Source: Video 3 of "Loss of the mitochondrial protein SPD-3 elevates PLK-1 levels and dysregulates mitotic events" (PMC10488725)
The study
The authors film live early C. elegans embryos, wild type (WT) or carrying spd-3(oj35), a temperature-sensitive, maternal-effect point mutation in the gene for SPD-3, and compare their mitosis.

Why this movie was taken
To compare microtubule dynamics in the two genotypes. One-cell embryos in mitosis express EBP-2::GFP, a marker of the growing plus-ends of microtubules; individual moving spots are called comets. WT is on the left, spd-3(oj35) on the right. The display is greyscale and appears inverted, so darker means more EBP-2. Spinning-disc confocal, one image every 400 ms for 1 min (150 frames); the printed clock runs from 00:00 to 00:59, apparently min:s. Scale bar 10 µm. Worms were kept at 25 °C for 4 h before analysis; imaging was at room temperature.

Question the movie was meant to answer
Do the number, speed or duration of growing microtubule ends differ between WT and spd-3(oj35) embryos, or are they alike?

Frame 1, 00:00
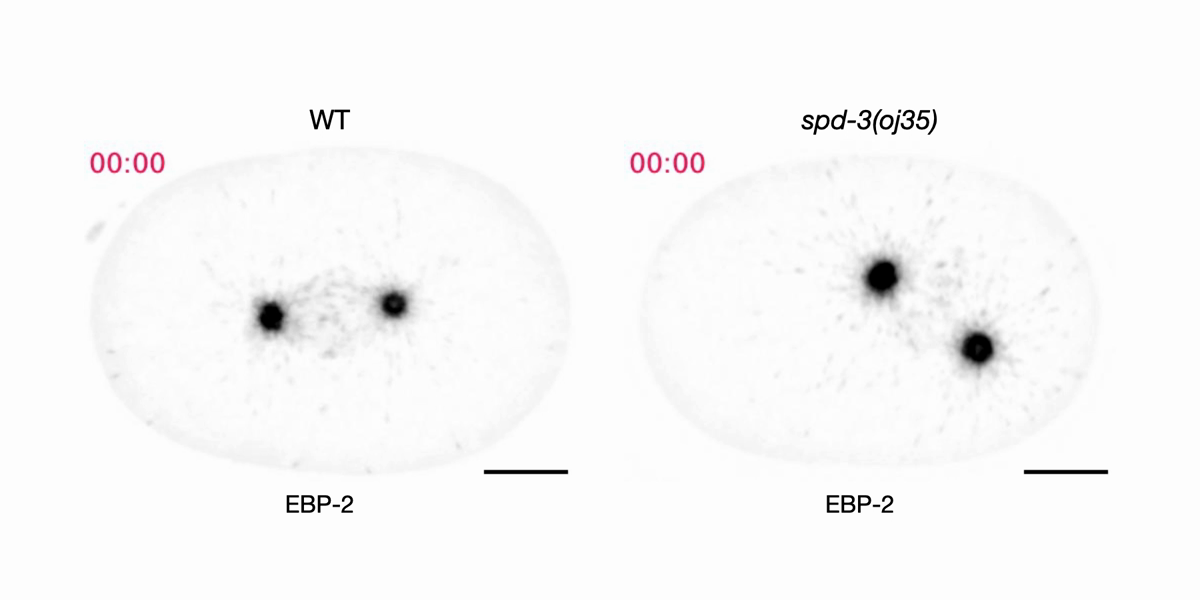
Each one-cell embryo is in mitosis, with two centrosomes nucleating microtubules. Minus-ends stay mostly near the centrosomes while plus-ends grow outward, some toward the chromosomes to build the spindle, others toward the cortex as asters. EBP-2 binds only growing plus-ends, so a comet marks one microtubule elongating, and its disappearance marks a pause, a switch to shrinkage or loss from the focal plane. In other work on this embryo, cortical dynein pulls on astral microtubules to centre, align and later displace the spindle. The movie asks whether the SPD-3 mutation, in a mitochondrial protein, changes this growth itself.

The WT spindle is already central and lies nearly along the long axis, its poles about 15 µm apart with EBP-2-rich fibres between them, probably around metaphase, although chromosomes are unlabelled. The mutant poles are similarly separated, but their axis is tilted by roughly 35–40° and sits well off-centre toward one end, so positioning is already abnormal. Microtubules are nonetheless growing there: comets radiate from both centrosomes toward the cortex. The mutant asters look denser and the region between its poles sparser, but focal plane, stage or expression could explain this. One frame cannot give comet speed or duration.

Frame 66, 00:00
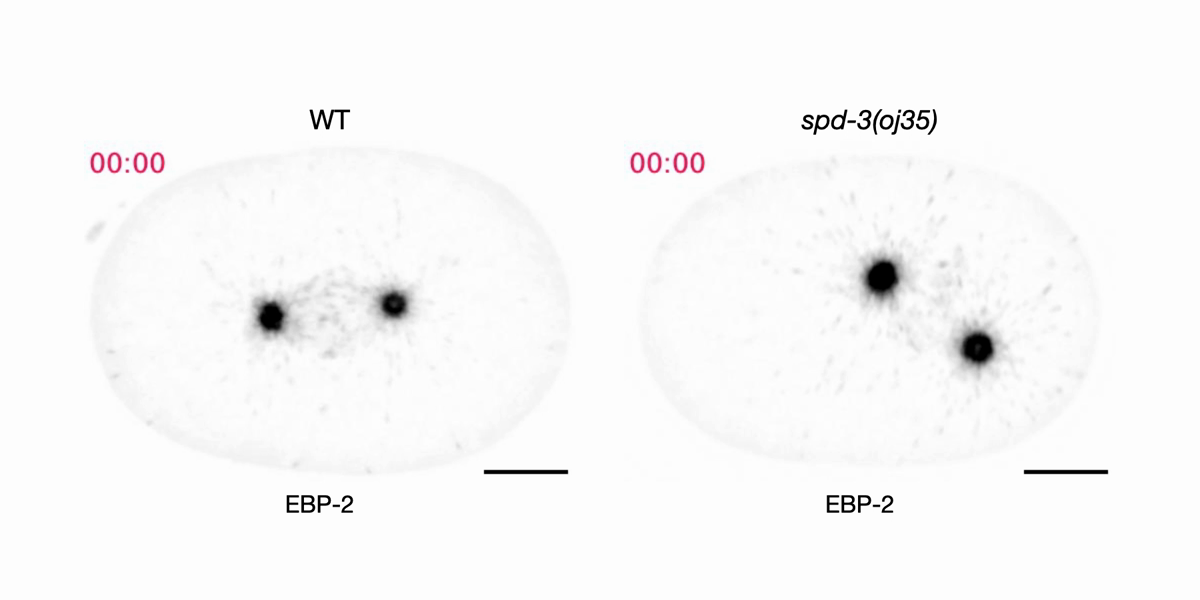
Microtubules in the mutant's asters are elongating by adding tubulin at their plus-ends. Within this same clock second, most EBP-2 comets shift outward along radial paths from their centrosomes, typically by about 0.24 µm and in some cases 0.3 µm or more. Both centrosomes stay put, so this is polymer growth, not drift of the whole aster. The mutant panel has advanced by one exposure (400 ms), so the typical speed is about 0.6 µm/s. That is somewhat below the 0.88 µm/s measured for astral microtubules in control embryos in another study (PMC5045193), but different imaging and comets growing out of the focal plane can lower such a figure. It argues against a gross block to plus-end growth in the mutant.

The WT panel still shows its first exposure, so it says nothing yet about WT growth or spindle movement. The mutant spindle neither moves nor turns appreciably and remains tilted and off-centre. Comet duration and number need longer tracking.

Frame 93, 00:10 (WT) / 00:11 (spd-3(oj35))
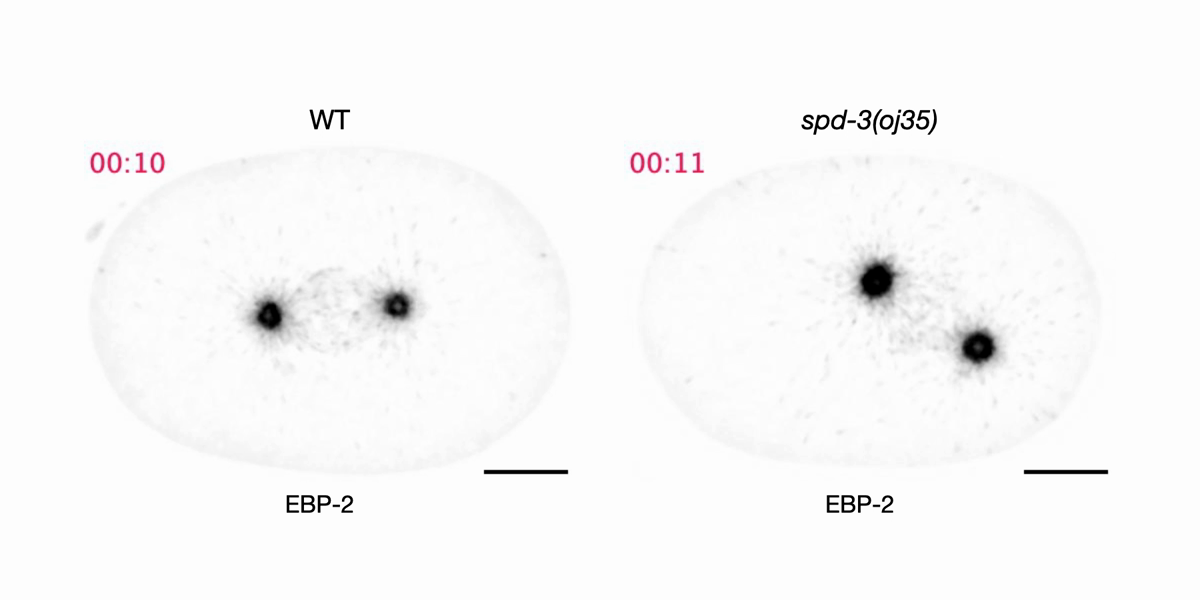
Both centrosomes keep sending out growing microtubules, now with slow spindle movement in the mutant. WT comets can be followed too: they advance at about 0.7 µm/s, against roughly 0.65 µm/s in the mutant, so both genotypes elongate microtubules at broadly similar rates. At that pace a mutant plus-end could cover about 7 µm in this interval, enough to cross much of an aster. The comets now visible are therefore probably largely a new set, so nucleation as well as elongation appears to continue. The mutant's comets become slightly fewer and fainter, which may be bleaching or focus, not less growth.

The mutant's inner pole moves about 0.7 µm toward the egg's middle, mostly in the second half, while its partner stays put. The tilt drops by about 3°, so its asters may still bear unequal pulling forces, though the spindle remains off-centre. EBP-2 now forms a speckled network between the mutant poles, so their earlier sparseness was at least partly focus or stage.

The WT spindle lengthens by about 0.5 µm and keeps its alignment, with no sign of rapid anaphase elongation. Comet number and duration remain unresolved.

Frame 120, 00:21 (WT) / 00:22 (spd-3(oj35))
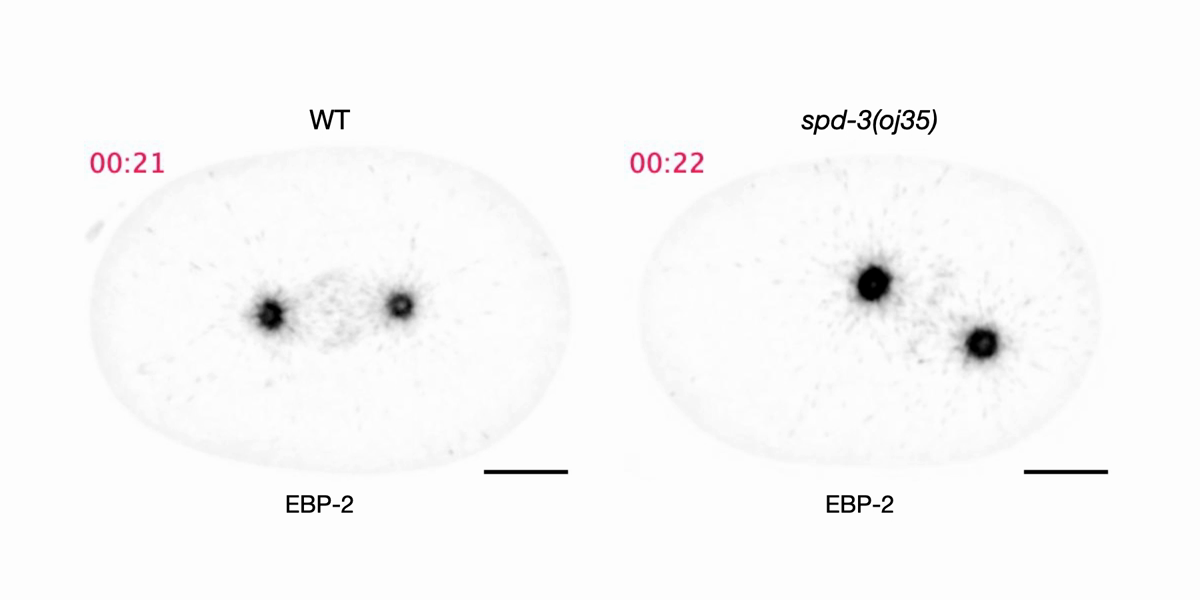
The mutant spindle is turning toward the egg's long axis without being centred. Its two poles shift about half a micrometre in opposite directions, each toward the long axis, so the tilt falls by roughly 4° to about 29°, mostly between 14 and 18 s. The spindle midpoint stays about 7 µm off-centre. This looks like a torque without a net centring force, and it now involves both poles, not just the inner one. Cortical dynein pulling on the two asters is a probable source, though microtubules pushing on the cortex could also contribute, and the forces are not seen here.

Comets still radiate from both asters in each genotype, so growth persists in the mutant while its spindle is misplaced, which suggests the positioning defect does not come from a lack of growing microtubules. Both spindles lengthen only about 0.3 µm, giving no sign of rapid anaphase elongation. The EBP-2 network between the mutant poles fluctuates in density but persists. A subtle difference in comet speed, number or duration remains untested.

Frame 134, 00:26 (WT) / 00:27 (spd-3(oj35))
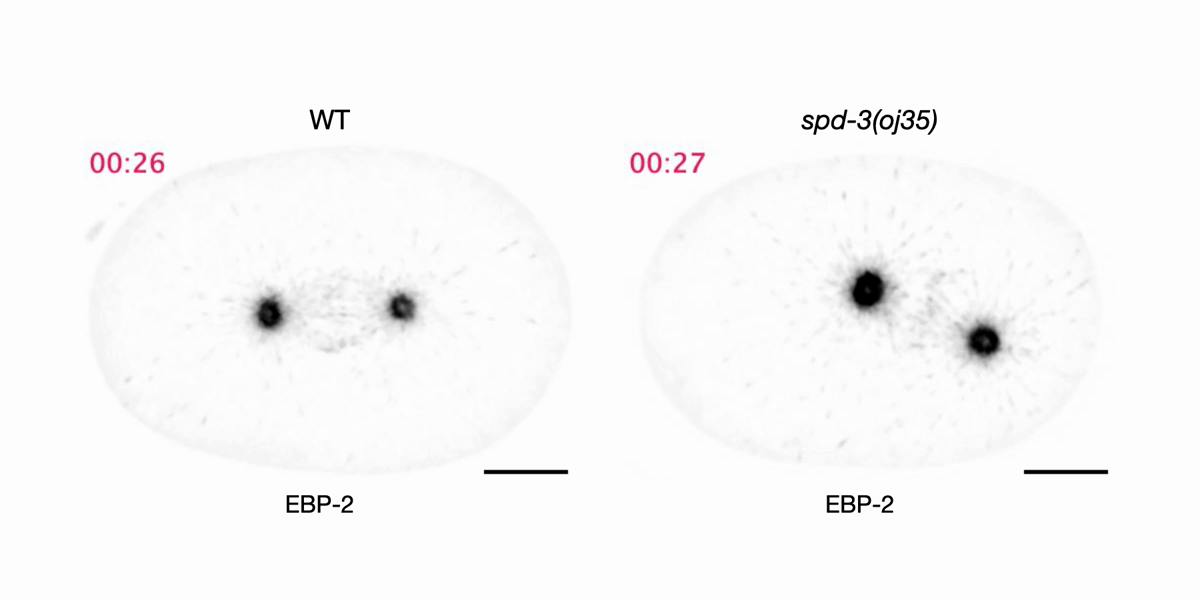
The mutant spindle is turning toward the long axis faster than before, driven mainly by its inner aster. That pole moves about 1.0 µm, both toward the long axis and back toward the egg's middle, while the outer pole shifts only about 0.3 µm the opposite way across the axis, mostly after 24 s. The tilt falls from about 29° to 24°, roughly 1° per second, against about 0.4° per second in the previous interval.

Because the inner pole moves more, the spindle midpoint also edges about 0.2 µm along the egg toward its centre, about as little as in the first ten seconds. Centring is therefore weak compared with turning. The inner aster has more cytoplasm on its far sides, so dynein there or at the cortex could give it a net pull, but the frames show only the movement.

Comets stream from both mutant asters throughout, so growing microtubules are available while the spindle corrects its orientation. The WT spindle barely moves, and neither spindle elongates by more than about 0.3 µm, so anaphase elongation is still not evident.

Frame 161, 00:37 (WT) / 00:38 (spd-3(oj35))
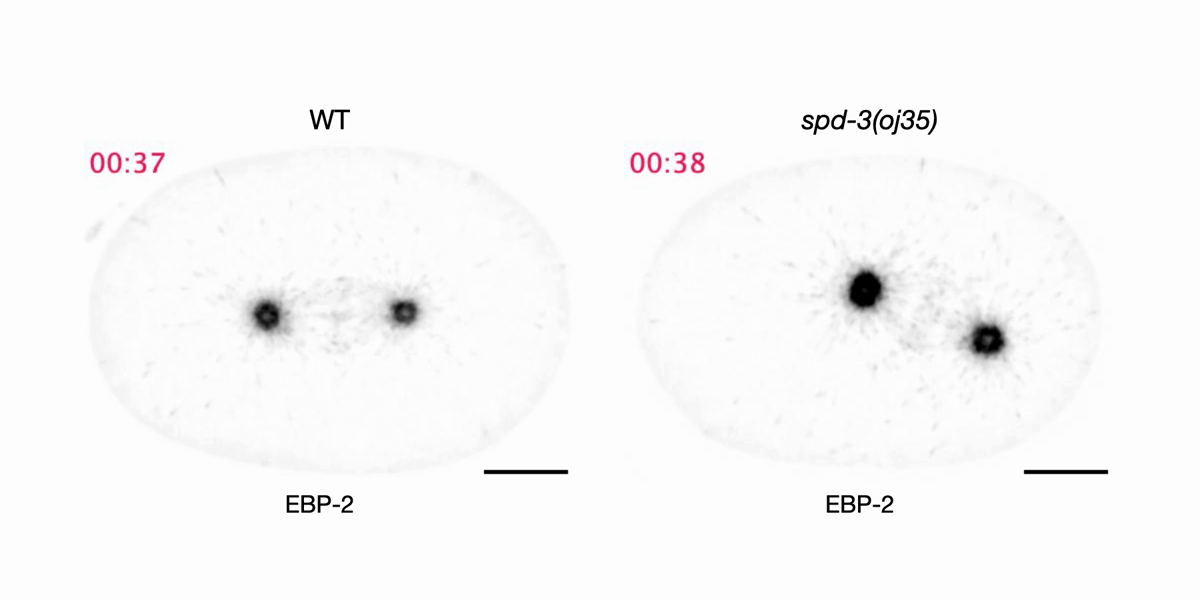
The mutant spindle has nearly stopped turning and is now slowly lengthening. Its tilt falls another 2-3° by about 32 s, then holds or drifts back slightly, ending near 22°. The inner pole moves about 0.3 µm toward the egg's middle and the outer pole about 0.4 µm toward the nearer end. Because these displacements nearly cancel, the midpoint stays put and centring makes no progress. The torque has probably dropped close to balance, while roughly opposed pulls on the two asters, sliding within the spindle, or both stretch it.

The WT spindle also lengthens by about 0.6 µm while staying central and aligned, and after about 32 s its fainter pole slides roughly 0.5 µm across the egg's axis while the other stays put. Both spindles elongate at only about 0.06 µm/s. In other work, wild-type spindles lengthen mildly for about 100 s before anaphase and then faster (PMC11376571), so late metaphase fits best, but without labelled chromosomes neither can be assigned.

Comets still fill both mutant asters and the region between its poles, so spindle turning stalls without any obvious loss of microtubule growth.

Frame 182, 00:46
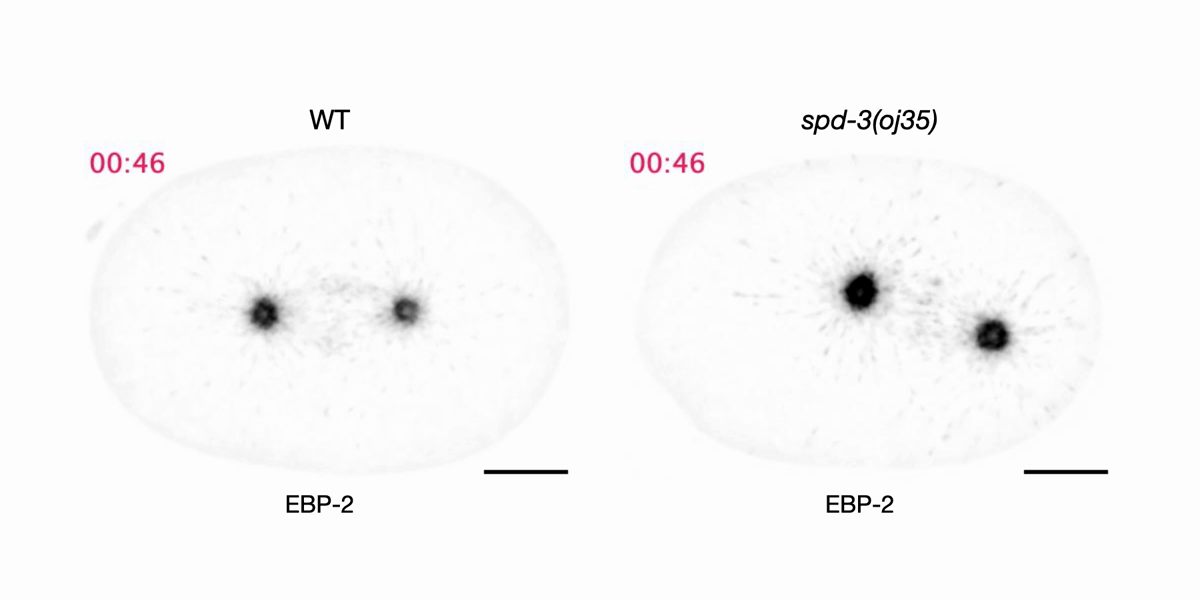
The mutant spindle resumes turning while it stretches, so the stall was only a pause. Its tilt hardly changes until about 43 s, then drops to about 18-19° by 46 s. This time the outer pole drives the turn, moving about 0.5 µm toward the long axis while the inner pole moves much less in that direction. The torque has probably shifted to the outer aster, through dynein pulling or microtubules pushing at the nearby cortex, but neither force is visible.

Lengthening is steadier than the turn and faster than before: the mutant poles separate by about 0.8 µm, near 0.09 µm/s. They move apart almost equally along the egg's length, leaving the spindle 6-7 µm off-centre. The WT spindle gains about 0.4 µm, mostly before 42 s, and stays aligned. Separation alone does not show anaphase: in this study's chromosome-labelled embryos, poles reach 16-17 µm apart before chromatids part, in WT and mutant alike.

Radial comets are distinct around both mutant asters late on, including toward the near end of the egg, so microtubule growth persists during turning. WT comets are fainter and fewer, but those that can be followed still advance at about 0.7 µm/s, so brightness or focus could explain the difference.

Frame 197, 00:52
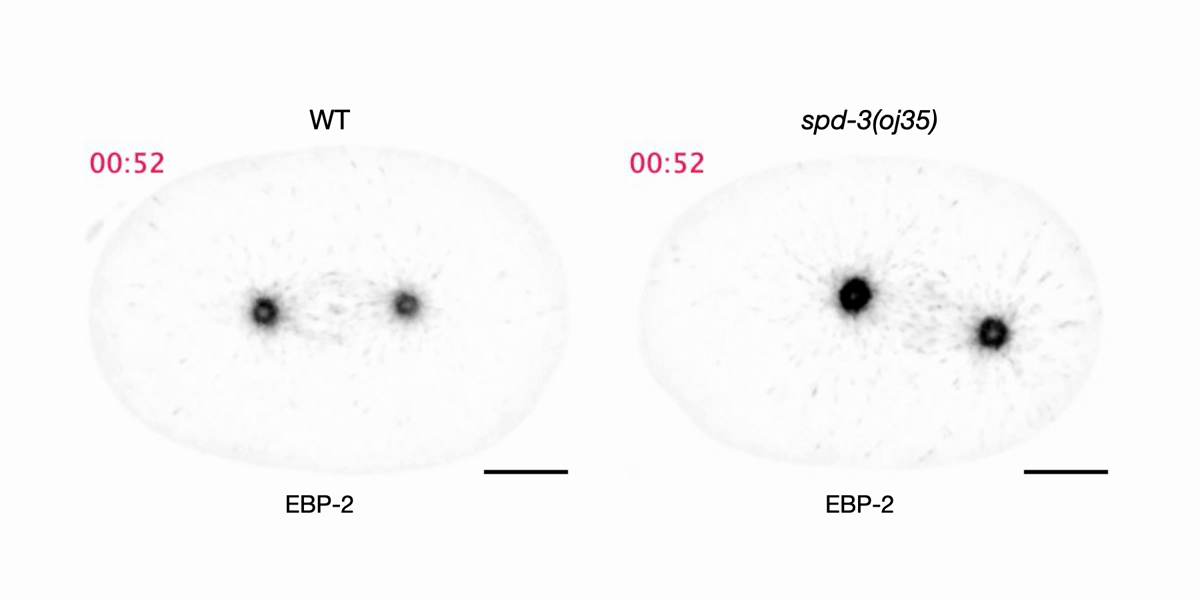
The mutant spindle keeps turning toward the long axis and lengthening, with its inner aster leading again. That pole moves about 0.8 µm, mostly toward the egg's middle, while the outer pole shifts only about 0.3 µm toward the long axis. The tilt falls from about 18° to 15°, mostly before 50 s, and the poles separate by roughly 0.5 µm. The midpoint edges about 0.4 µm inward but remains over 6 µm off-centre. The alternating lead of the two poles suggests a fluctuating balance of forces, probably from dynein on astral microtubules, rather than one steady pull.

The WT poles stay about 17 µm apart, but the fainter pole swings about 0.6 µm back across the egg's axis, reversing and overshooting its earlier slide, while the other moves only about 0.2 µm. In other work, cortical pulling drives transverse spindle oscillations, mainly in anaphase (PMC13340844). One small swing could be their onset or just metaphase jostling, and the paused elongation gives no support for anaphase.

Long radial comets still fan from the mutant's outer aster toward the near end and flanks, so turning proceeds with growing plus-ends plentiful there. WT comets advance slightly faster, about 0.7 against 0.65 µm/s, while their faintness prevents a fair comparison of number or duration.

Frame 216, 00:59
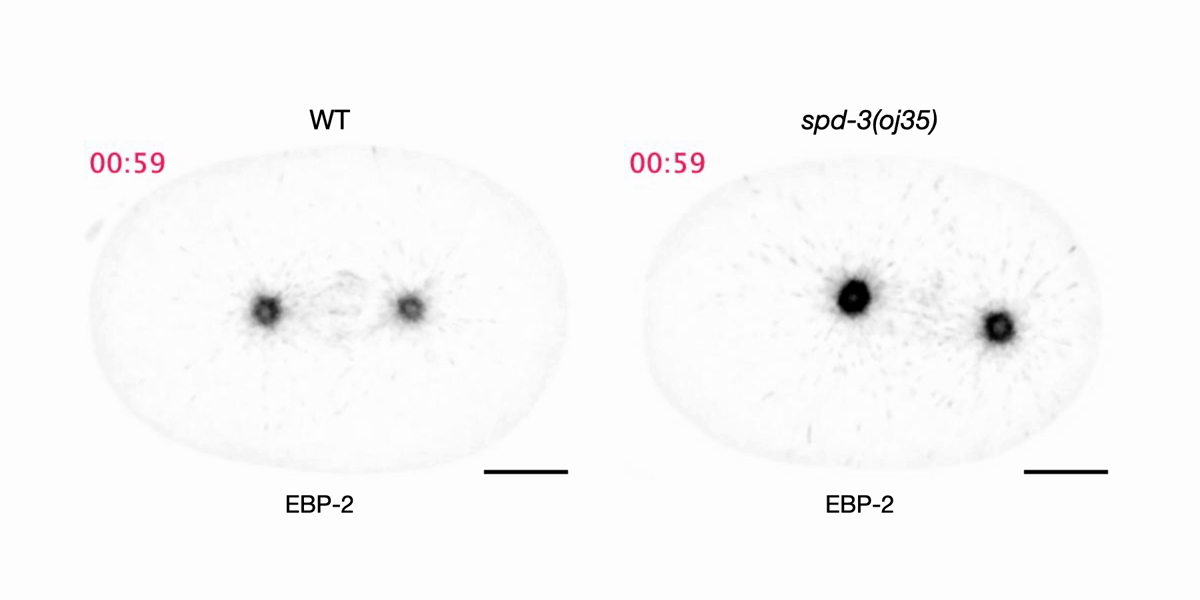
The mutant spindle keeps turning and lengthening, now led by its outer aster. That pole moves steadily, about 0.7 µm toward the near end and 0.7 µm toward the long axis, while the inner pole barely shifts. The tilt falls from about 15° to 12° and the poles separate by about 0.6 µm. The midpoint loses most of its recent inward gain, so alignment has improved over the minute far more than centring. Cortical dynein pulling the outer aster is a probable cause.

One mutant microtubule appears to grow throughout: its comet runs toward the flank cortex, covering about 5 µm in 7 s, or 0.7 µm/s. That is slightly faster than the mutant's typical 0.6 µm/s and shows that growth can be sustained.

The WT spindle shifts about 0.4 µm toward the end nearest its fainter pole, lengthening by only about 0.3 µm, and that pole drifts back across the axis by a similar amount. A small posterior shift would look like this, but the egg's polarity is not marked. Neither spindle shows clear anaphase elongation. The mutant's plus-ends grow robustly; WT comets still move at nearly 0.7 µm/s, so any difference in speed is modest, and number and duration stay uncertain because WT comets are faint.

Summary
Centrosomes nucleate microtubules whose growing plus-ends carry EBP-2. Some plus-ends build the spindle, while others explore the cytoplasm and reach the cortex, where, in other work on this embryo, dynein pulls on them to position the spindle. Growth continued in both embryos throughout the minute. Comets moved outward at a median of about 0.7 µm/s in WT and 0.6 µm/s in the mutant, with no clear trend over time. One mutant comet could be followed from about 40 to 59 s, covering some 13 µm.

The WT spindle was central and aligned from the start and lengthened from about 15 to 17 µm. From about 32 s its fainter pole swung across the axis and back by 0.5-0.8 µm, and the spindle shifted about 0.7 µm toward that pole's end over the minute. The mutant spindle began tilted by about 37° and some 7 µm off-centre. It turned in bursts: fast around 22-27 s, stalled around 32-43 s, then resumed, ending near 12°. Its two poles took turns leading, which suggests fluctuating, unequal forces on the asters. It lengthened from about 14 to 17.5 µm, at 0.04 µm/s until 33 s and nearly 0.09 µm/s afterwards, but stayed 6-7 µm off-centre. Neither spindle showed clear anaphase elongation. In the study's chromosome-labelled embryos, poles are already 16-17 µm apart before chromatids part in both genotypes, so late metaphase (or, in the mutant, delayed congression) fits, but the stage is uncertain here.

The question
The movie answers it partly. Growing ends are alike in kind: nearly all comets followed outside the spindle move outward in both genotypes, and the mutant has no gross growth defect. In this pair, mutant comets are about 10-15% slower, at both poles, over the whole minute and with two ways of measuring. Both lie below the 0.88 µm/s of control embryos in another study (PMC5045193), though methods differ. Apparent durations are similar, typically about 3 s in WT and 3-4 s in the mutant, but are cut short when comets leave focus or fade. At equal contrast the mutant shows about twice as many comets, yet WT signal is dimmer and its centrosomes fade more, so expression, focus or bleaching could explain this. One embryo each cannot tell a genotype effect from ordinary variation. Tracking comets across many stage-matched embryos would be needed.

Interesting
1. The mutant spindle turns about 25° while its midpoint hardly moves along the egg. In the study's chromosome-labelled mutant embryo, the spindle likewise turns from about 30° to near the long axis before chromatids separate. Late correction of orientation without centring may therefore recur. The movement is clear, the cause uncertain. Longer movies with labelled dynein, and laser cutting of each aster, would test the forces.

2. EBP-2 forms a ring, roughly 0.8-1 µm in radius, with a paler core at centrosomes in both genotypes, for example at both WT poles and the mutant outer pole at 00:59. The pericentriolar material has inner and outer layers in C. elegans (PMC6684319), so plus-ends may start growing mainly in the outer part, with the core excluding EBP-2. The ring is clear, its meaning moderately uncertain; imaging with γ-tubulin, SPD-5 and a centriole marker would test it.

3. The mutant's centrosomes carry more EBP-2 over a larger area than WT's, while its comets are slightly slower. In atx-2 mutants, enlarged centrosomes nucleate more microtubules, which grow more slowly, perhaps by depleting free tubulin (PMC5045193). The same could apply here, but confidence is low because brightness is not matched. Within each embryo one centrosome is also larger than its partner: the inner one in the mutant, and one in WT too, so this asymmetry is not specific to the mutant. Z-stacks with γ-tubulin and PAR markers would test both points.

